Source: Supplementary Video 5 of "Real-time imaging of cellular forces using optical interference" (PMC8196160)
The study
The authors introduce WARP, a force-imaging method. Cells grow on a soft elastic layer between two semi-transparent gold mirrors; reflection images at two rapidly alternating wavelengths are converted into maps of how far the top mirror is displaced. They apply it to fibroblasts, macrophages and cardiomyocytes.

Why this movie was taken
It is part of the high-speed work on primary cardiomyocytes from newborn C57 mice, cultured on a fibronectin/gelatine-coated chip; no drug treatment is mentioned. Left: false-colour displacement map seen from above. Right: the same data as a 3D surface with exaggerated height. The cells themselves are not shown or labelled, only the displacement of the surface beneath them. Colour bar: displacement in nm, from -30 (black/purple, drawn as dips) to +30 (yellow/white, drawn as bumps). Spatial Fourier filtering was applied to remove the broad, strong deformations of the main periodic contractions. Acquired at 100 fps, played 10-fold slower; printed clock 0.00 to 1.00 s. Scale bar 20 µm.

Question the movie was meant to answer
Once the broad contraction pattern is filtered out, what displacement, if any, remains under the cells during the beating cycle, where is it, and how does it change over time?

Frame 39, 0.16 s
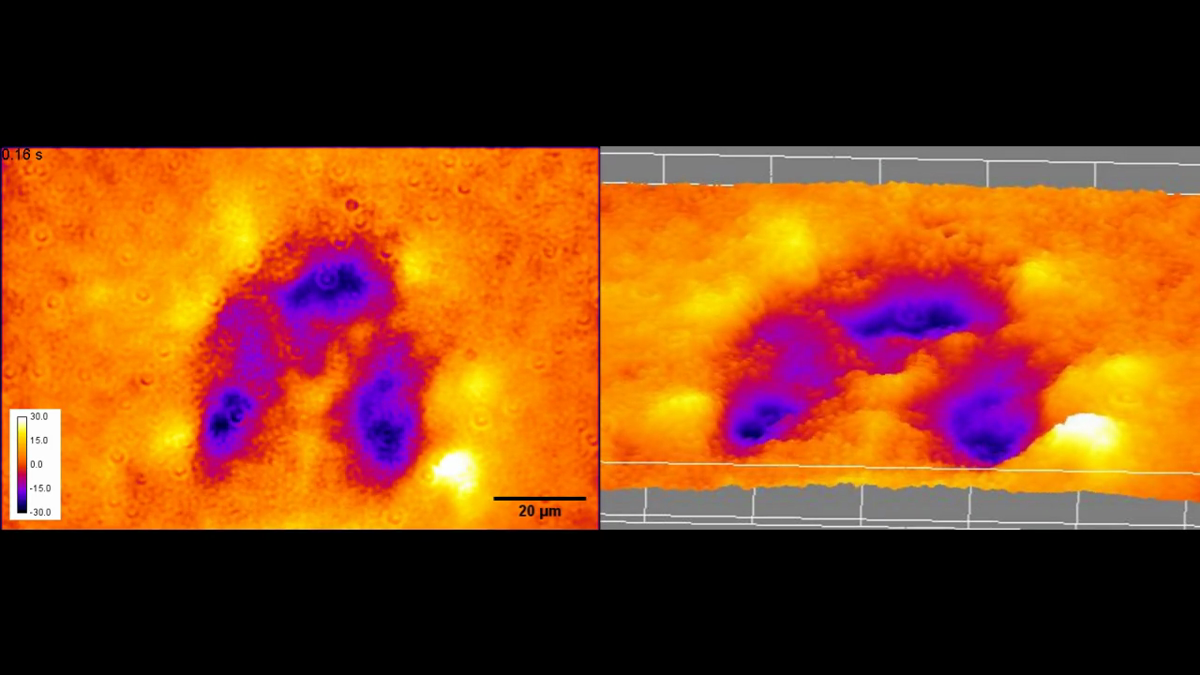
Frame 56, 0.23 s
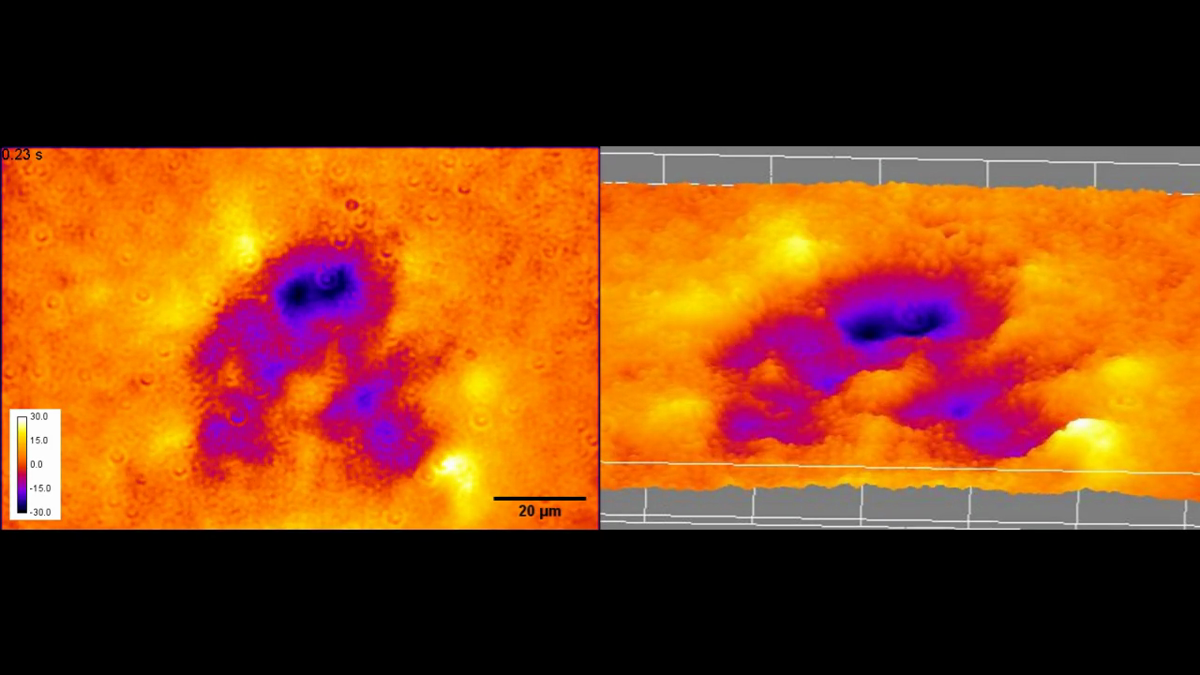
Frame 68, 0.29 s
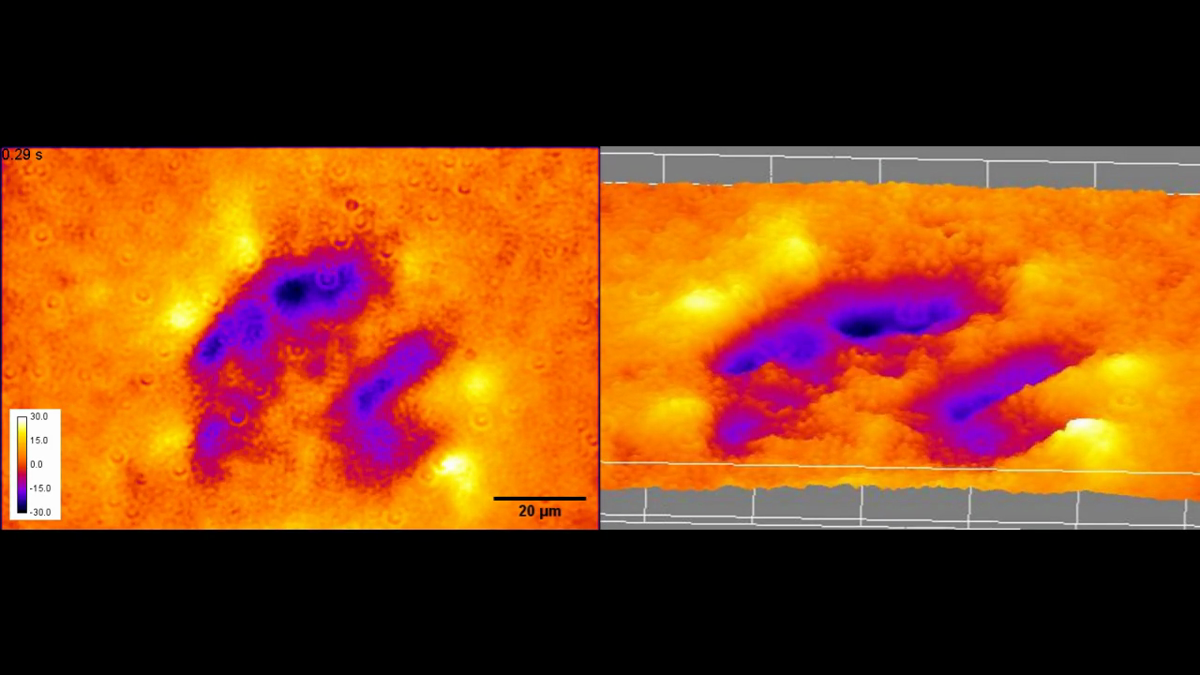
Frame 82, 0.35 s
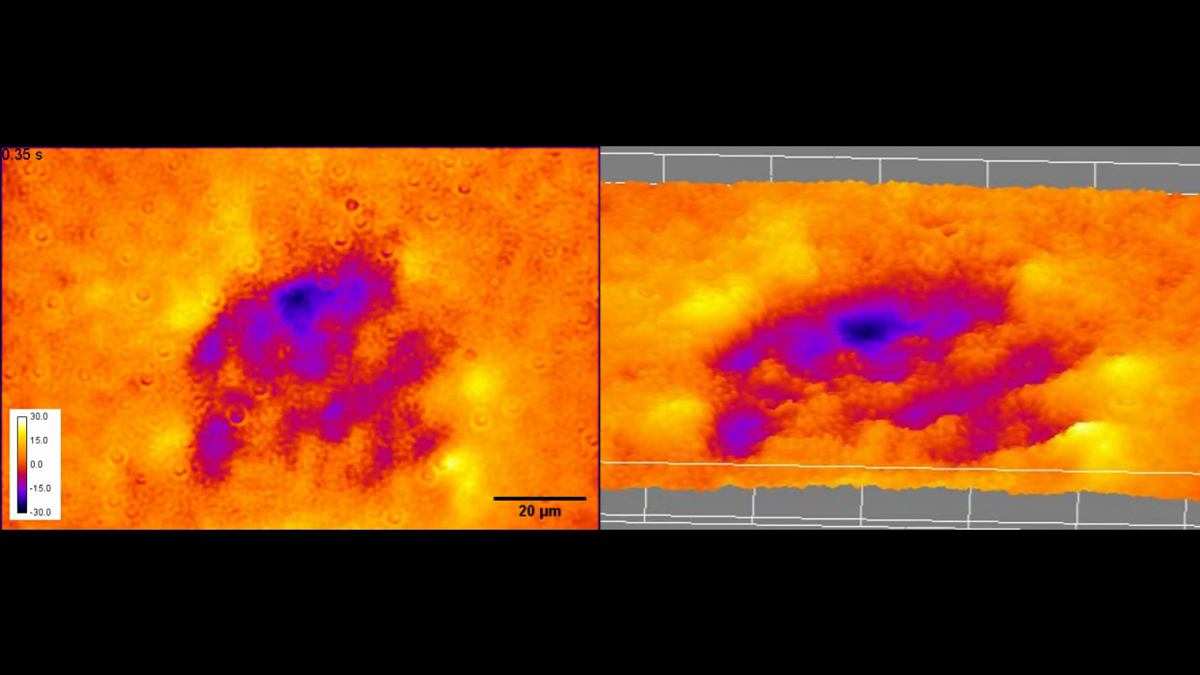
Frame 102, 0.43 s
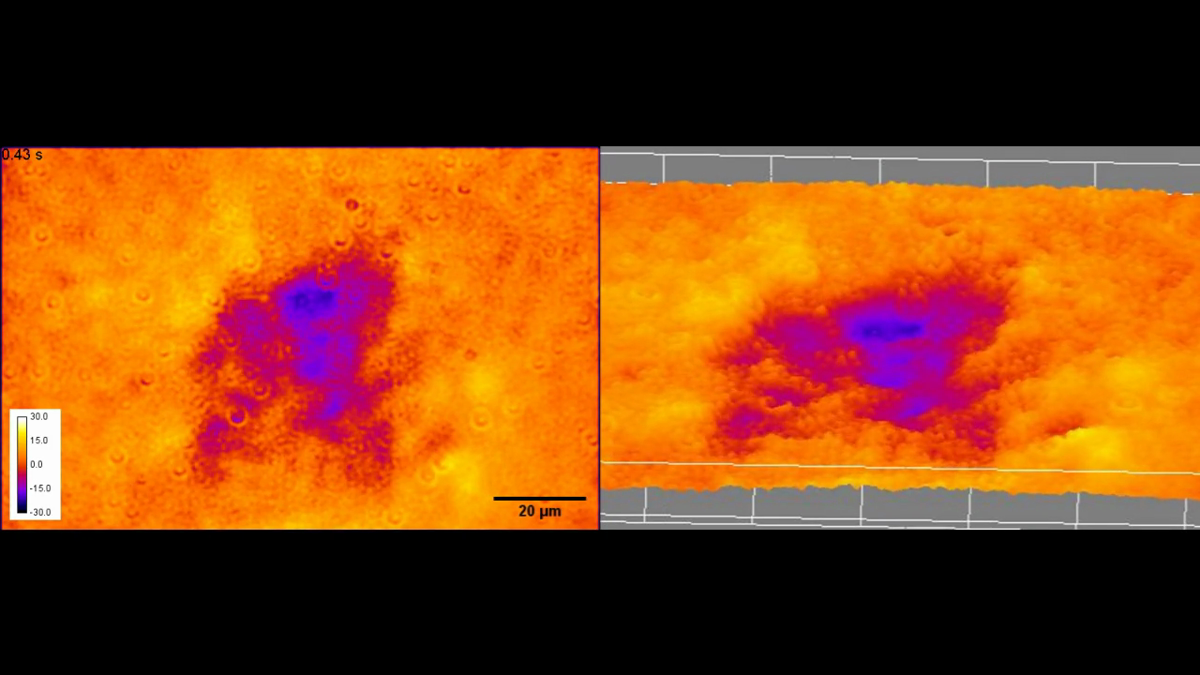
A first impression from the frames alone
Unloading runs the same way along the shorter zone in the first and last cycles. Seen: the outer arm unloads first and the opposite end last, in about 0.13-0.22 s and again in about 0.87-0.93 s, at roughly 0.2-0.25 mm/s by the earlier measurements. In the middle cycle the order is different: the middle of the trough shallows first, near 0.55-0.57 s. Loading of the same zone shows no comparable delay. Inference: a direction kept in two cycles and lost in one suggests a preferred path for sarcomere-to-sarcomere release that does not always win, or a fixed gradient of relaxation time that load sharing can mask. Calcium waves of similar speed are known, so speed alone does not identify the mechanism.

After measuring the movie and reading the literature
One sweep of release, not a repeated direction
In one second of film of one patch under beating mouse heart cells, the surface released clearly from its outer end inwards in one of five small unloading events; the apparent repeat in the last event came in two steps, and its main release ran the other way.

The tests that could settle the proposed cause (many beats, labelled sarcomeres, calcium) cannot be run here. The reader's own refutation test, two stationary patterns, came out against the claim in the last event.

The movie shows the gel surface springing back after tiny contractions of newborn mouse heart cells. The reader proposed that the shorter dip unloads from outer arm to far end in the first and last events, suggesting a preferred path. I removed repeated frames (100 real time points), converted colours to nanometres and followed the dip along its length.

The first event is as described: half-unloading moves from 0.150 to 0.203 s over about 24 µm, robust to axis and smoothing, at about 0.4-0.5 mm/s. Delays fit it better than two fixed patterns. Its outer half does follow a lobe of the neighbouring zone, and mixing in that lobe can shrink the slope to 0.63 ms/µm but not reverse it. In the middle event the central stretch releases together before both ends. Loading is nearly simultaneous.

The last event differs from the claim. The outer half gives up a few nanometres at 0.87-0.90 s and slows while the lower half stays down. The lower half then drops fastest near 0.93 s and the outer end near 0.96 s, opposite to the claim across axis variants, at unclipped positions and after allowing for the neighbour. Only its early minor stage runs in the claimed direction. The front seen by eye is largely a colour-contour effect: the -15 nm contour moves at about 0.24 mm/s, the quoted speed.

Two unloadings were left out. After 0.30 s the ends go first; after 0.64 s there is a weak outer-first trend over about 20 ms. A clear full sweep thus occurs in 1 of 5 events, with one weak companion. The first event also sits at the foot of a main contraction's decay in Fig. 5b, so it may differ in kind.

What is seen is a changing order of release in one zone over one second. The cause is untested; variable sarcomere yielding is my inference. The nearest opened paper reports stochastic yielding in iPSC cardiomyocytes, and lengthening waves are established in SPOC work. The source paper names SPOC waves and plots summed volume; I found no order per event in what I opened. Other movies cannot test it at the decoded rate.

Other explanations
1. Preferred path or weak directional bias from outer arm to far end (about 10%). For: first event, weak trend at 0.64 s, early stage of the last event. Against: last main drop reversed; no such order at 0.30 or 0.55 s.

2. Fixed gradient of relaxation time masked by load sharing (about 7%). For: the far end is often deepest and late. Against: it drops first in the main stage of the last event and early after 0.30 s. Load sharing itself is untested.

3. The first event is partly the tail of the main beat's relaxation, so differs in kind from the others (about 50% as a contributor; compatible with the best explanation). For: Fig. 5b puts the start (16.2 s) at the foot of a main contraction's decay, with a small bump on it. Against: the zone re-deepens at 0.06-0.08 s.

4. Filter or elastic crosstalk from the neighbouring zone (about 8%). For: in the first event the outer half's rate follows the neighbouring lobe (r 0.69-0.88 in the outer 10 µm, falling below zero at the far end), and adding 50% of the lobe signal cuts the first-event slope from 2.06 to 0.63 ms/µm. Against: the slope keeps its sign for all tested mixtures, and a linear spatial filter cannot create delay from one synchronous pattern. In the last event the outer half does not follow the lobe at 0.86-0.91 s (r about -0.5 to 0.1). Only one neighbour was tested.

5. Frame repeats, clipping or interleaved wavelengths as the whole cause (under 3%): repeats removed, clipping checked, wavelength offset about 5 ms and averaged.

6. Calcium wave: untestable here; near-synchronous loading argues against a slow activation wave.

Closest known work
PMC13574337 (opened, passages; eLife 2026), nearest: individual sarcomeres in human iPSC cardiomyocytes yield and lengthen rapidly and largely stochastically from beat to beat. Same: release order varies between events. Differs: labelled sarcomeres, another cell source, no substrate map. What is left as new: only a description of release order in five unloadings of one zone.

PMC8196160 (opened; source): same cells, SPOC waves named; no order per event found.

PMC6597731 (opened, passages): model of lengthening waves along a myofibril in SPOC; simulation, single myofibril.

PMC7687892 (opened, passages): warmed neonatal rat cardiomyocytes oscillate at about 7 Hz; contraction propagates along the myofibril in its simulation, said to match experiment. Differs: heating, sarcomere tracking.

PMC13542557 (opened, passages): neighbouring sarcomeres switch phase stepwise in warmed neonatal rat cells; scale of five sarcomeres.

PMC7532212: search abstract only. PMC5060095 could not be opened.

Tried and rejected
Fixed-depth contours: rejected, because depth differs along the zone and mimics a front. Half-times alone in the last event: supplemented by maximum-rate times because the display clips. Variance spectra of synthetic fronts and two-pattern sums did not discriminate well. Individual fitted delays in the first event are uneven, so only a slope is given. My first idea that the outer arm releases together with the neighbouring lobe in both events was tested: it holds in the first event only; in the last event it depends on the window (r 0.57-0.8 over 0.84-0.93 s, but about -0.5 to 0.1 over 0.86-0.91 s), so it is dropped. BIC values assume about ten independent positions and are rough. Unfiltered data and more beats are not in the movies.

